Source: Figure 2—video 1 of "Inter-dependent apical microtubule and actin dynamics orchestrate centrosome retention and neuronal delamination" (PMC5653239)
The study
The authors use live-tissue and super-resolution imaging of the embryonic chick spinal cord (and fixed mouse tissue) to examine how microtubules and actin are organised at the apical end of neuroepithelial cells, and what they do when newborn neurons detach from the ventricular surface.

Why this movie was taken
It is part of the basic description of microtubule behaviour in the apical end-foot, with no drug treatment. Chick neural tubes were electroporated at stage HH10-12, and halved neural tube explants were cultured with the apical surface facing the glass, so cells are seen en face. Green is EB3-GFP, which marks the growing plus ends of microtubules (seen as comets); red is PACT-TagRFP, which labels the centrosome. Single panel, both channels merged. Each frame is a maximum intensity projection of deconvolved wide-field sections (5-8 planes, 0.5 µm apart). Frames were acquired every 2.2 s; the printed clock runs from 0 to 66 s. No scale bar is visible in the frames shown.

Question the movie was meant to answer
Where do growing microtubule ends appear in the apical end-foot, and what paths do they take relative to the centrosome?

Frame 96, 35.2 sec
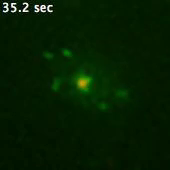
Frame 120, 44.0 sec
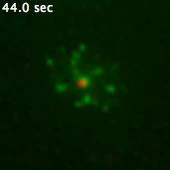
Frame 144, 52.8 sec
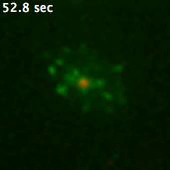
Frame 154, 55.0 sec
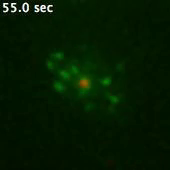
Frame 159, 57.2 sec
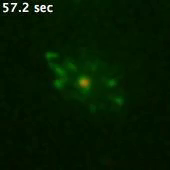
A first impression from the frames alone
Ends on both edges appear to converge on the same corner. Seen: movement toward this corner is not confined to the near edge. On the other adjoining edge, a comet curves from outward to sideways toward the corner (28.6-39.6 s), and a spot creeps the same way (46.2-52.8 s). EB3 at the corner is elongated roughly along one edge at 55.0-59.4 s, along the other at 61.6-63.8 s, and along the first again at 66.0 s. Inference: the corner may receive ends from both edges, through geometry that funnels bending filaments into the narrowest angle, or through guidance toward a multicellular junction. I saw no equally clear convergence on the other corners.

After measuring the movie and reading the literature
Growing filament ends meet at a sharp corner
In one end-foot of an embryonic nerve-precursor cell, growing microtubule tips head toward the sharpest, most distant corner along both edges that meet there; cell shape is the likeliest reason, but a direct test of that did not settle it.

Growing microtubule tips in this one chick end-foot head toward the upper-left corner along both adjoining edges: 9 rim-parallel track-edge units on the left and 6 on the top, with one opposite on each. That part is seen. The reader's 28.6-39.6 s comet does bend sideways but is about 16 px short of the corner, and the 46.2-52.8 s creeping spot is real. The clearest top-edge arrival begins earlier: between 8.8 and 26.4 s one comet leaves the centrosome area, bends along the top edge and ends in the corner. The "alternating elongation" is weaker: both edges carry spots together at 57.2-59.4 s, and the 66.0 s bar is two peaks.

Why the tips meet there is not settled. Geometry is the simplest account. Tips fanning out from the centrosome and turned along an edge should gather in the sharpest, most distant corner, and a uniform fan would send this one 24% of tips, against 10-15% for each other corner. But the direct test came out mixed. Among 27 tracks starting near the centrosome, 13 turned toward the corner predicted from their starting angle, 11 turned away and 3 stayed straight. For tracks aimed at this corner it was 6 and 2; for the rest, 7 and 9. Four tracks aimed elsewhere turned into this corner's sector and two left it; a lens-shaped outline makes three of the four agree with geometry. An easier test, the direction of rim motion, agreed in 31 of 36 units, but straight radial paths pass it too. I put geometry at about 55%, tracks along existing filaments at 20% and guidance by the corner at 15%.

The pattern recurs clearly in one of two other usable cells. In fig2-video2 one end receives 6 comets by each edge. In fig2-video4 the left tip receives 3 and 1, and only 9 of 14 rim tracks follow the rule, with the centrosome position assumed. Fig4-video1 gave too few tracks.

EB3 is at the corner in 25 of 31 time points, though two other rim sites reach 20. Tips turning down the side wall or capture at a junction could each explain the dwell; neither can be tested without depth or a junction label.

The source paper reports bending and growth along the actin cable, but in what I read no corner bias; Fig. 2A covers only 10 s of this cell. Fly work shows comets zipping along borders by angle. What remains new is small: two-sided arrival at a corner, counted in very few cells.

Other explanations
1. Guidance or capture at this corner, for example at a multicellular junction (about 15%). For: tracks 33, 36, 37 and 47 turned toward it from both sides against the hull prediction; corner occupancy is the highest, 25 of 31. Against: the excess is 2 net tracks in one cell; a lens outline removes three of the four; geometry already ranks the corner first; two other sites reach 20 of 31; no junction marker.

2. Growth along existing microtubules or actin bundles that happen to lead to the corner (about 20%). For: EB3 lies close to the actin belt in the paper; would explain turns that geometry misses. Against: not visible here, no actin or tubulin label.

3. Tracking identity swaps or outline error making the pattern (about 10%). For: 2.2 s sampling, ambiguous links at 52.8-57.2 s, results shift with outline. Against: track 20 and the corner spots are visible by eye.

Contributor to the long dwell, not a rival: tips turning down the side wall, flattened by the 5-8 plane projection; the paper shows rim microtubules continuous with apico-basal ones. Untested, no z here.

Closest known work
Nearest: PMC5093320 (Gomez 2016, opened in passages): fly epidermis; EB1 comets meeting the border zip along it most often below 30 deg and undergo catastrophe most often above 60 deg; cell shape organises microtubules. Same: rim deflection. Left as new: tips reaching one corner by both edges in a live chick end-foot, 1 cell here and 1 clear other.

PMC7920549 (eLife 2021, opened in passages): model with zipping along boundaries and catastrophe imposed at sharp corners; angle distributions reflect multicellular corners. Different: simulated corner fate, minus ends on the boundary, no live count per corner.

PMC5653239 (source, opened): bending and growth along the cable; no corner bias found.

PMC6381790 (title and abstract only): tricellular junctions and division orientation; different process.

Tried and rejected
- Claim that geometry alone suffices: withdrawn after the turning test gave 13 toward, 11 away.
- Loose-tracking sign test in other movies: noisy (fig2-video4 31 of 55, fig2-video2 51 of 79, small lens-shaped cell in fig4-video1 13 of 14); replaced by directed tracks.
- Moment-based orientation at the corner: confounded by two spots in one window.
- Binomial p for 31/36 (6e-6): not used, because radial motion passes and steps are not independent.
- Track ends per corner (7 of 57, equal to B2): fragmented tracks, not used.
- Four searches for corner or tricellular capture of interphase plus ends: no direct match.

